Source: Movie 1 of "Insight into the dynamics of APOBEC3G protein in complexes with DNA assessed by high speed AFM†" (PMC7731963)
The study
The authors use time-lapse high-speed atomic force microscopy to watch single molecules of A3G, an antiviral cytidine deaminase that binds single-stranded DNA (ssDNA). A3G has two domains, an N-terminal one and a C-terminal catalytic one. Several DNA substrates are compared.

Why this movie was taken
It films A3G with the 69 nt tail substrate, a 69 nt ssDNA tail attached to one end of a 379 bp double-stranded DNA tag that marks the complex. The file has no caption; its number and the DNA length and shape point to this substrate. Purified protein and DNA (4:1) are imaged in liquid on APS-treated mica, without cells or fluorescent markers. Single panel; brightness should report height. The long thread is the DNA tag; A3G binds the ssDNA next to it. AFM does not tell the two domains apart. 398 ms per frame, 161 frames; printed scale bar 50 nm.

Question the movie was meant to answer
How do the shape and position of A3G at the ssDNA end of the DNA behave over time?

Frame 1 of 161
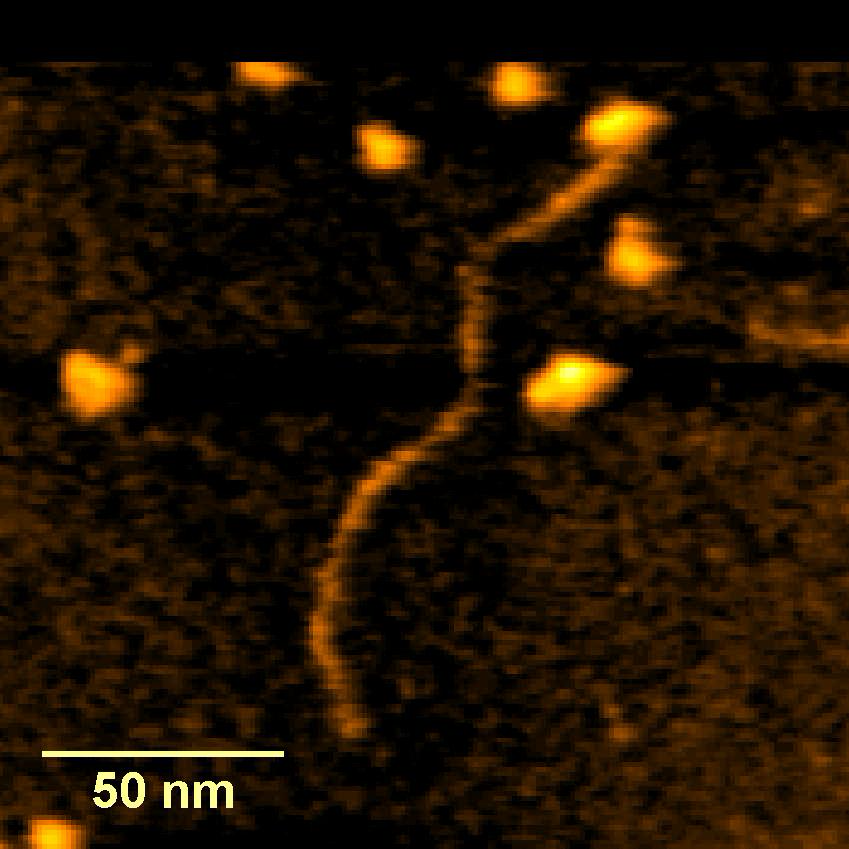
A3G restricts retroviruses such as HIV-1 by binding the single-stranded DNA made during reverse transcription and deaminating its cytosines to uracil. Its C-terminal domain carries out catalysis, while the N-terminal domain is known to contribute much of the nucleic-acid binding. A flexible link joins the two, so the protein may change shape while it holds DNA. Here, purified A3G meets a 69 nt single-stranded tail, with a 379 bp duplex marking the complex; the movie asks how the bound protein's shape and position vary.

The complex is already assembled at the start. The duplex runs as one gently bent thread of roughly 140–150 nm, a little over the 130 nm expected for 379 bp, and only one end carries a tall particle, as expected for A3G on the tail. The tail itself is not resolved; it is probably wrapped in or hidden beneath the protein. The bound A3G is elongated, roughly 18 by 12 nm including tip broadening, and covers about 95 nm², against 55 nm² for the smallest free particles. It may therefore hold two A3G molecules: at this 4:1 mixing ratio most complexes on a 69 nt tail were dimers in other AFM work (PMC6298963). One molecule with extended domains, plus the DNA beneath it, is the alternative.

Several detached particles are probably free A3G, expected with protein in excess. One beside the duplex has a smaller side lobe and is also about twice the smallest size. The other duplex end is bare.

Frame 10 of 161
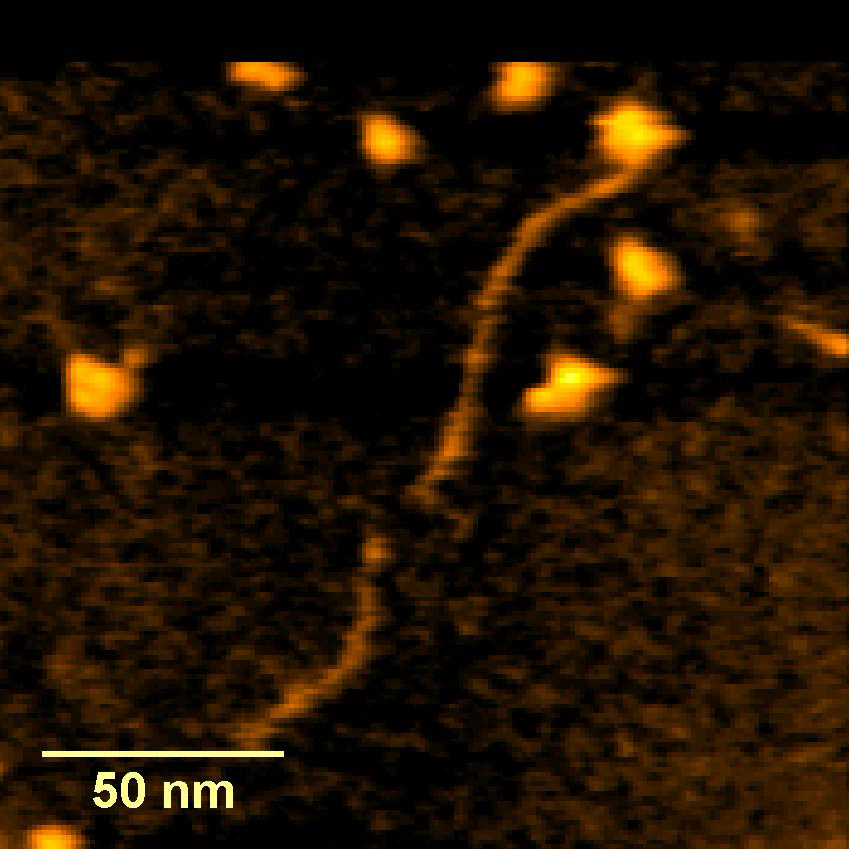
A3G stays with the tailed end over these 3.6 seconds, but it does not sit rigidly there. Within about 1.5 seconds it shifts sideways until the duplex tip lies exposed, with the protein's centre roughly 12 nm away, and by frame 7 it caps the tip again. The unresolved ssDNA tail probably acts as a flexible tether, letting A3G swing without letting go; brief release and rebinding is possible but less likely. In one intermediate scan its outline is jagged, so it was moving while the tip crossed it.

Its outline also goes from elongated to compact and then to a broader, angular form. Domain rearrangement could do this, as could rotation on the mica. The lobed particle beside the duplex changes outline too, so such variation does not require this DNA.

The duplex's bare end swings about 20 nm, showing weak surface attachment. The gap in the duplex is probably a segment moving or poorly tracked during scanning, rather than a break.

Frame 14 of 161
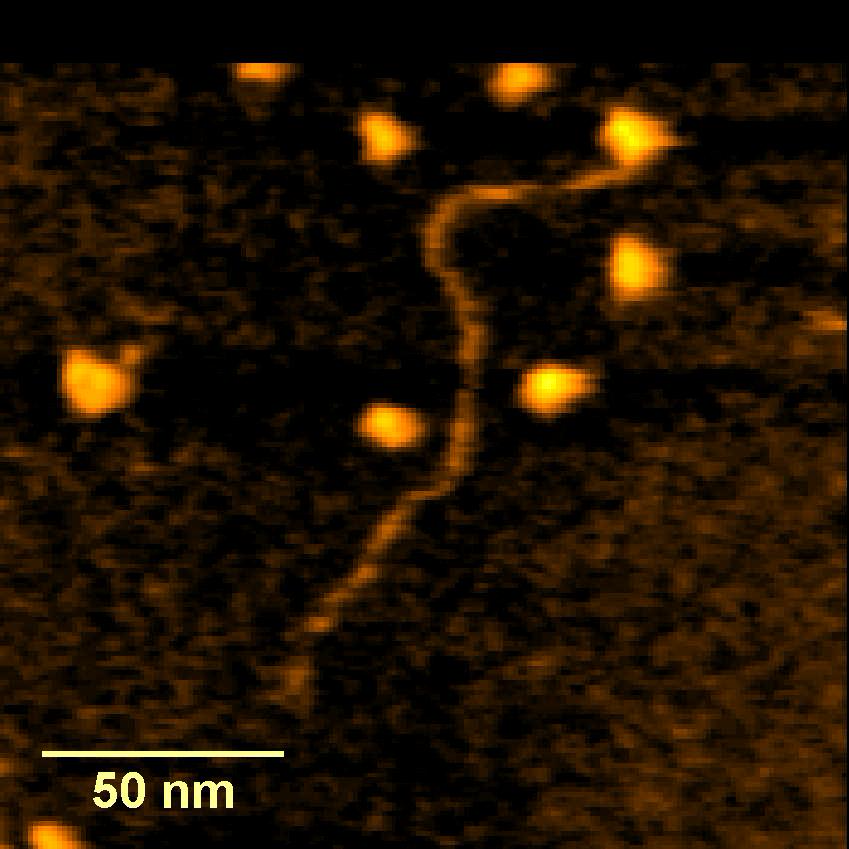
A3G stays on the tailed end for these 1.6 seconds and barely travels, while its outline flattens to an elongated form by frame 11 and is angular again by frame 14. The tail-bound state therefore tolerates reorientation or domain rearrangement, which these outlines cannot separate.

The clearest event involves free protein. Between frames 10 and 11 the particle beside the duplex loses its smaller lobe, and a separate particle appears on the other side of the DNA, about 30 nm away, where it then stays. The lobe was probably a second A3G that let go and was recaptured by the mica, though a new molecule landing from solution is possible. This weakens my earlier use of that lobed shape as evidence of shape variation within a single protein.

The duplex is continuous from frame 11, so the gap was not a break. Near A3G it kinks, straightens and then curves into a hook, probably by thermal motion against patchy surface contacts, since no particle sits on the bend.

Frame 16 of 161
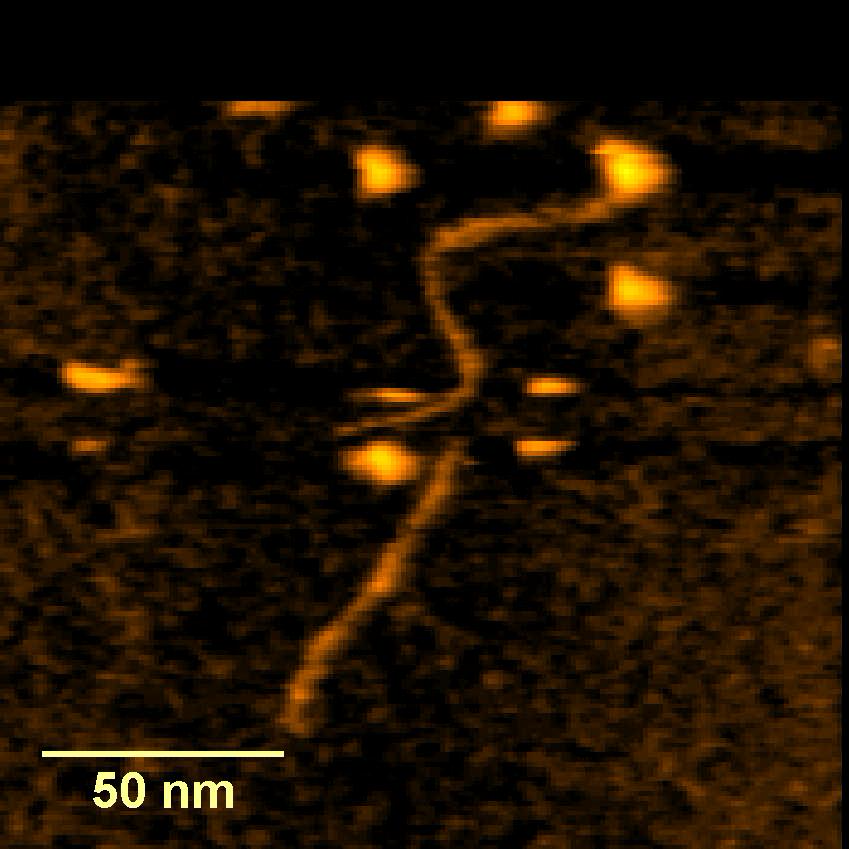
A3G keeps hold of the tailed end through these 0.8 seconds, and only its outline changes. It goes from a pointed shape to a compact block in frame 15, then to a broader wedge with a short projection on the side facing the opposite way from the earlier point. Rotation on the flexible tail or domain movement could explain this. A free A3G particle nearby briefly shows two close lobes in frame 15 and is a single wedge again in frame 16, so it changes form without this DNA. The lobes could be the two domains or two touching molecules.

The duplex bend sharpens to a kink and then relaxes, while its faint bare end becomes distinct, probably settling back onto the mica.

The fork and break in the current duplex are not DNA cleavage: free particles on both sides are split or doubled at the same scan lines, so the scan position probably jumped.

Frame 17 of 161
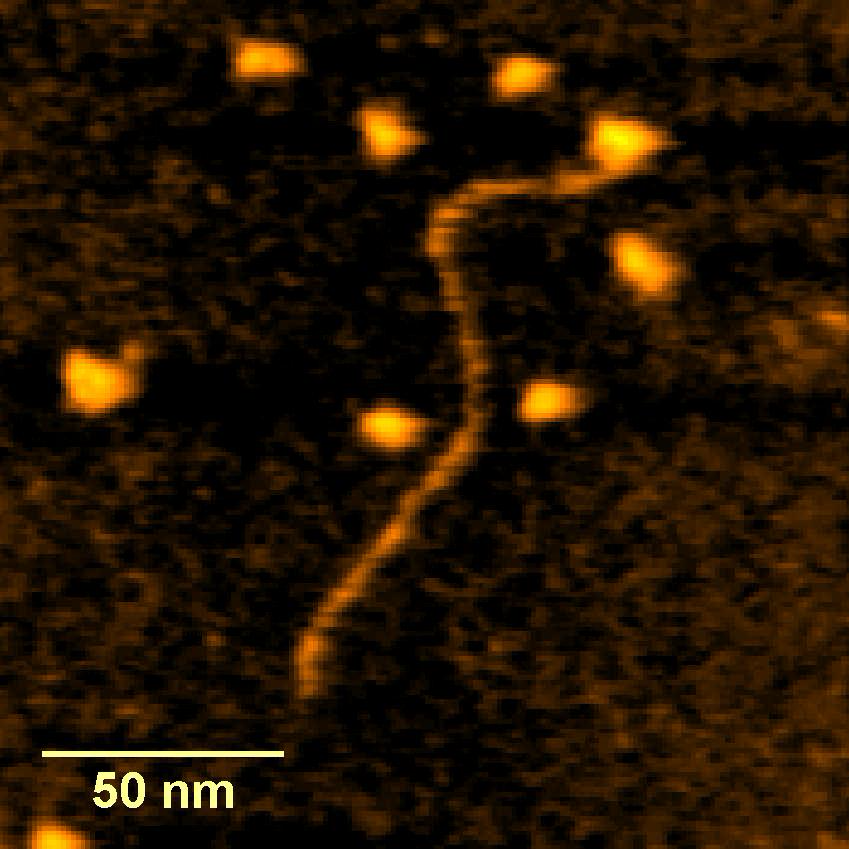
A3G stays on the tailed end for another 0.4 s. It hardly moves relative to the free particles around it, so the shared displacement of the field is drift, not protein motion. The short projection seen in frame 16 is gone and the protein is a more compact wedge tapering away from the duplex. A small reorientation on the ssDNA or a domain folding in could do this, but one scan cannot separate them from tip effects, especially as the free A3G nearest to it also changes, from a wedge to an oblong about 16 nm long.

The duplex is again one continuous thread of roughly 150 nm, and the doubled free particles beside it are single, which supports the scan-jump explanation and rules out cleavage. Its bend near A3G is slightly rounder, consistent with thermal relaxation. A free particle far from the DNA has a small side lobe, possibly a domain or a second molecule; the interrupted scan before it hides whether this is new.

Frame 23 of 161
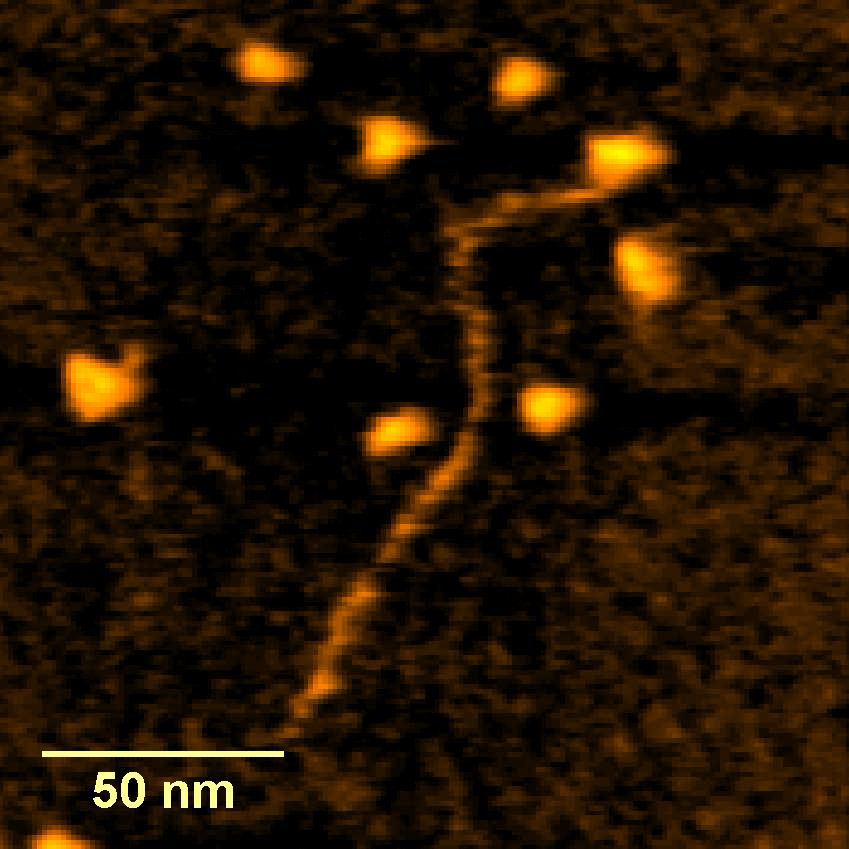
A3G holds the tailed end for another 2.4 seconds but changes form on it. By frame 18 the elongated protein is nearly round and lies about 4 nm farther from the duplex, whose tip curves toward it. One scan later it is broad again and back against the tip. The free A3G particles do not round up with it, so this brief change belongs to the bound molecule. Its domains may have folded together, or it may have turned on the flexible ssDNA; height alone cannot decide.

From frame 21 it settles as a wedge. Several free particles taper the same way, so tip or scan effects probably contribute, and my earlier readings of that point deserve less weight.

The duplex bend squares off, rounds by frame 22 and kinks again, while the bare end shifts several nanometres, consistent with thermal motion over patchy surface contacts. The distant free particle keeps its side lobe throughout, so that lobe is a persistent feature, either a domain or an attached molecule.

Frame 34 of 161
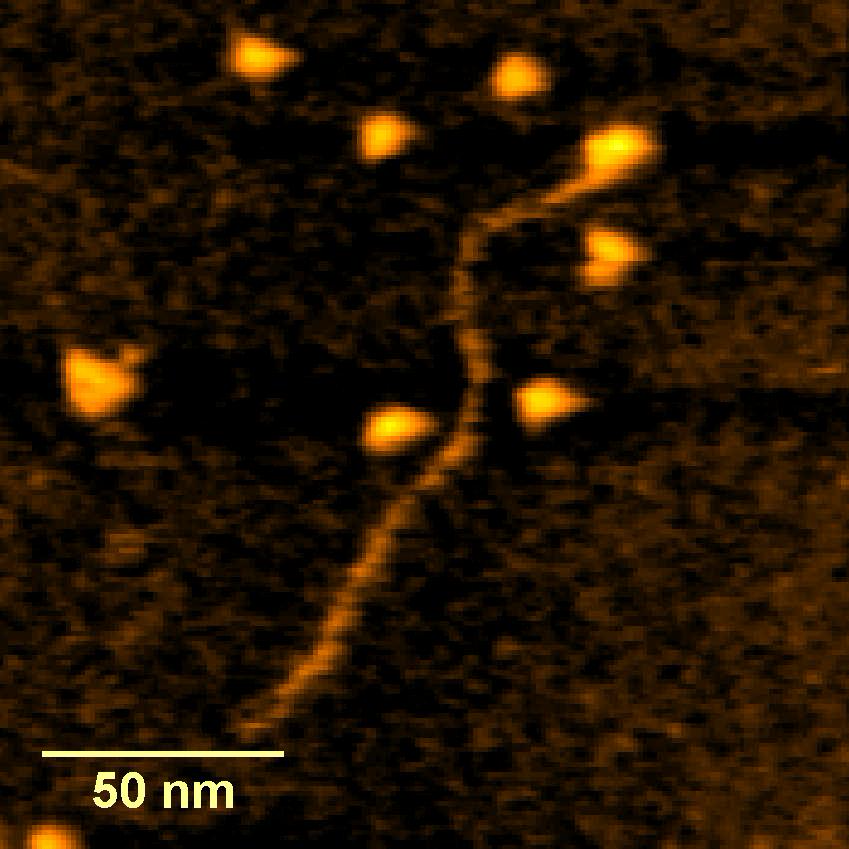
A3G keeps its grip on the tailed end for another 4.4 seconds while the complex realigns. It starts as a wedge sitting to one side of the duplex tip. By frames 30 and 32 a lower shoulder reaches back toward the DNA, and in frame 34 it is a compact oval in line with the duplex. The shoulder could be a domain or ssDNA folded against the tip; neither is resolved. The duplex arm beside it also tilts, so much of this change is probably whole-complex rotation rather than domain movement.

The neighbouring free A3G changes more, because it loses material. It is elongated and about one and a half times single size until frame 32. In frame 33 a small separate particle, about 7 nm across, lies some 14 nm from it, and in frame 34 that particle is gone. What remains sits about 7 nm closer to the DNA bend and is shrinking toward the size of single free particles. A second protein, or part of one, probably let go, so its earlier long shape was at least partly a pair rather than one stretched molecule. Its two close lobes in frame 34 could still be domains or motion during the scan.

The gap at the bend in frame 30 closes, so the DNA was not cut. The bare end swings about 10 nm.

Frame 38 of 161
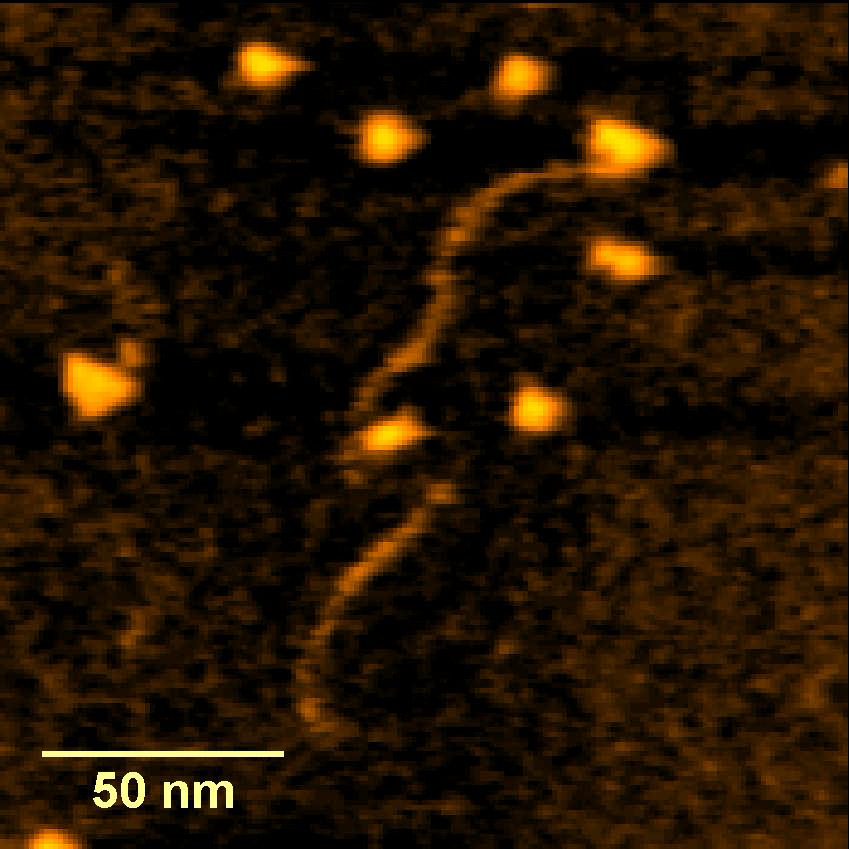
A3G stays bound over these 1.6 seconds while its orientation to the duplex changes. Through frame 36 it is an elongated body continuing the duplex arm. In frame 37 it stands across that axis with a notched, possibly two-lobed outline, and the adjoining duplex is thin and faint with about 5 nm unresolved. By frame 38 it is a wedge seated on the side of the duplex tip. A3G barely moves meanwhile, so the ssDNA probably kept hold as the tip swung; domain rearrangement may contribute.

The duplex moves most. After S-shaped bending, its middle is displaced roughly 20 nm to the edge of a free A3G. The lower part appears offset, and the bare end hooks the other way. Nearby free particles remain intact, so the DNA probably moved mid-scan; this frame alone cannot exclude a break or contact with that protein.

The neighbouring A3G loses its two lobes by frame 35, so motion during one scan could also explain frame 34's split.

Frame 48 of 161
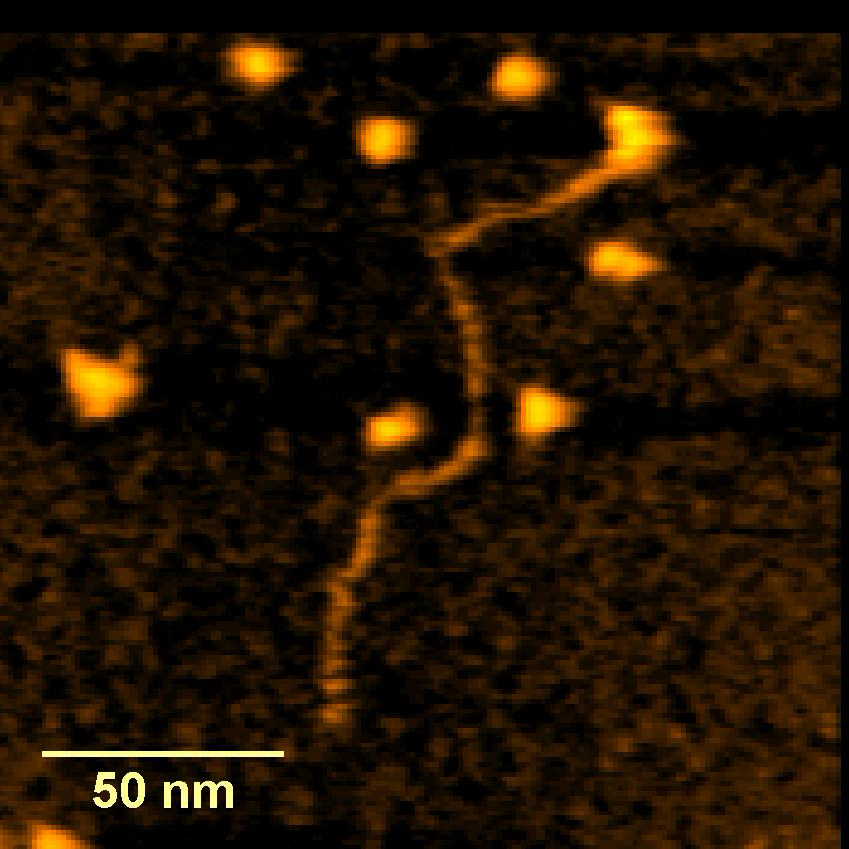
A3G stays on the tailed end for another 4 seconds, tolerating a large swing of the duplex. The adjoining DNA arm goes from lying nearly flat to tilting steeply up toward the protein, while A3G itself stays almost in place. Its outline passes from a rounded oval to a tapered body, a wedge and a compact form, then a broad angular one standing on the tip. The ssDNA probably acts as a hinge; rotation and domain rearrangement remain inseparable.

The duplex is continuous by frame 40 and runs between two free A3G particles, so frame 38's offset was motion during the scan, not a break. Gaps in the arm in frames 43 and 45 also close. In frames 45 and 46 the duplex rests against the free A3G on one side, then by frame 48 bends about 10 nm clear of it. That brief contact contrasts with the persistent hold at the tail and fits A3G's known preference for ssDNA, though chance contact is equally possible.

The distant free A3G keeps its side lobe, now closer to its body.

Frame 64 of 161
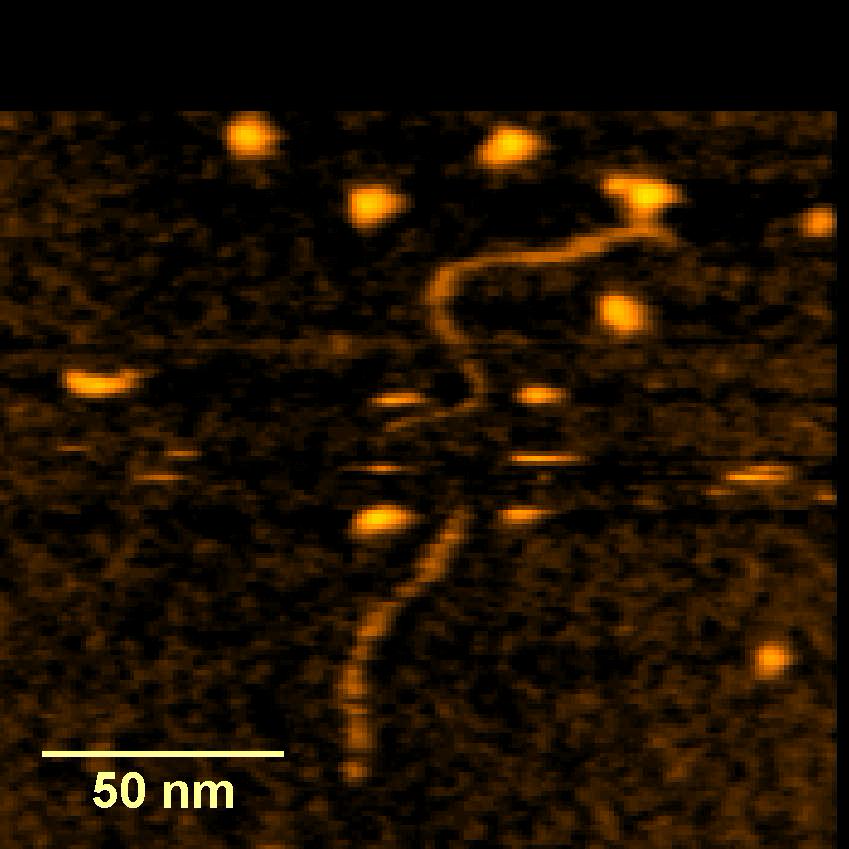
A3G keeps hold of the tailed end for these 6.4 seconds but changes its seat there. It first lies along the duplex tip, then tilts and sits on it as a wedge. From frame 59 a thin spur emerges beneath it, and by frame 64 the protein stands to one side on a narrow neck while DNA extends about 7 nm past it. The duplex tip probably swung past A3G, with the ssDNA tail folded back to hold it; the spur could instead be exposed ssDNA, since the junction is not resolved.

The neighbouring free A3G, now the size of the other single particles, shows two lobes about 6 nm apart in frame 51 and is compact by frame 53. With no added bulk, two domains of one molecule are the likelier reading here, though motion during one scan remains possible.

The duplex repeatedly touches and leaves a free A3G, so that contact is weak but not a single event. Small particles have also landed, perhaps protein from solution. The current gap cuts across free particles at the same scan lines, so it does not show cleavage.

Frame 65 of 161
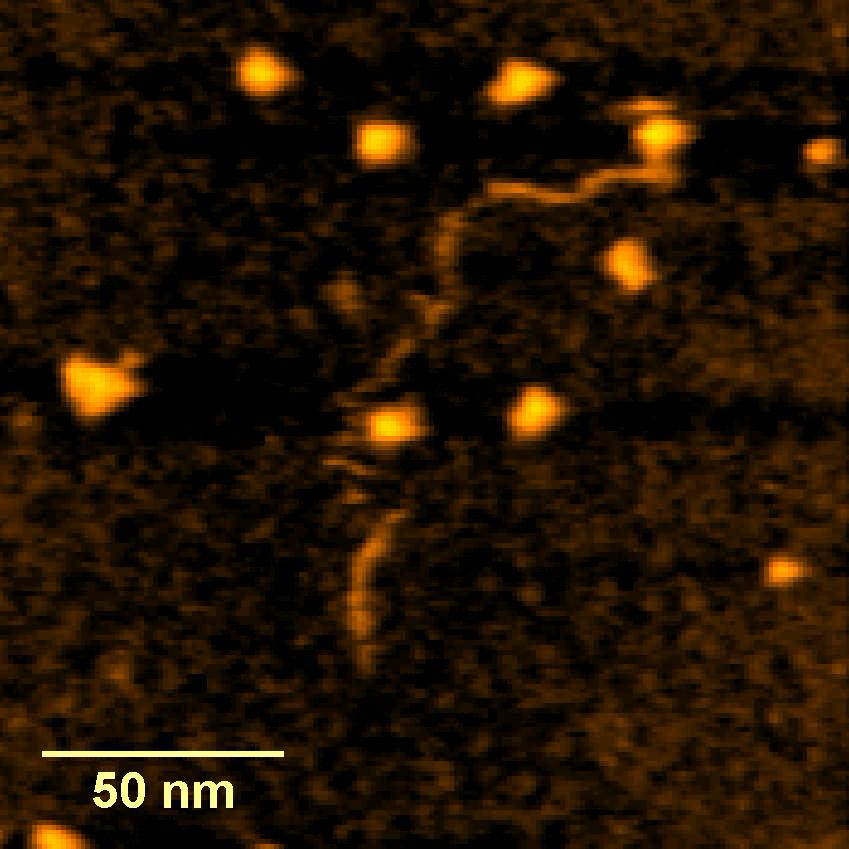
A3G stays on the tailed end through another scan while its body becomes nearly round, still joined to the duplex by the narrow neck; the DNA reaching past it is shorter, perhaps 3 nm. The neck's persistence favours a real offset attachment, through folded-back ssDNA or the junction, over a single-scan distortion. The round body now covers only about 55 nm², the size of one free A3G and roughly half of the bound protein's usual area. A thin separate strip on the side away from the duplex is probably the rest, a mobile lobe caught in only a few scan lines. It could be a domain or a second A3G, and one scan cannot say which.

The middle of the duplex moves most. It swings roughly 20 nm, from between two free A3G particles to the outer side of one, where it breaks into fragments. Those particles are whole this time, so the gap is probably local DNA motion rather than a scan jump. The middle probably lifted off the mica and passed over that protein while the bare end stayed down. Cleavage or brief contact cannot be excluded from this frame alone.

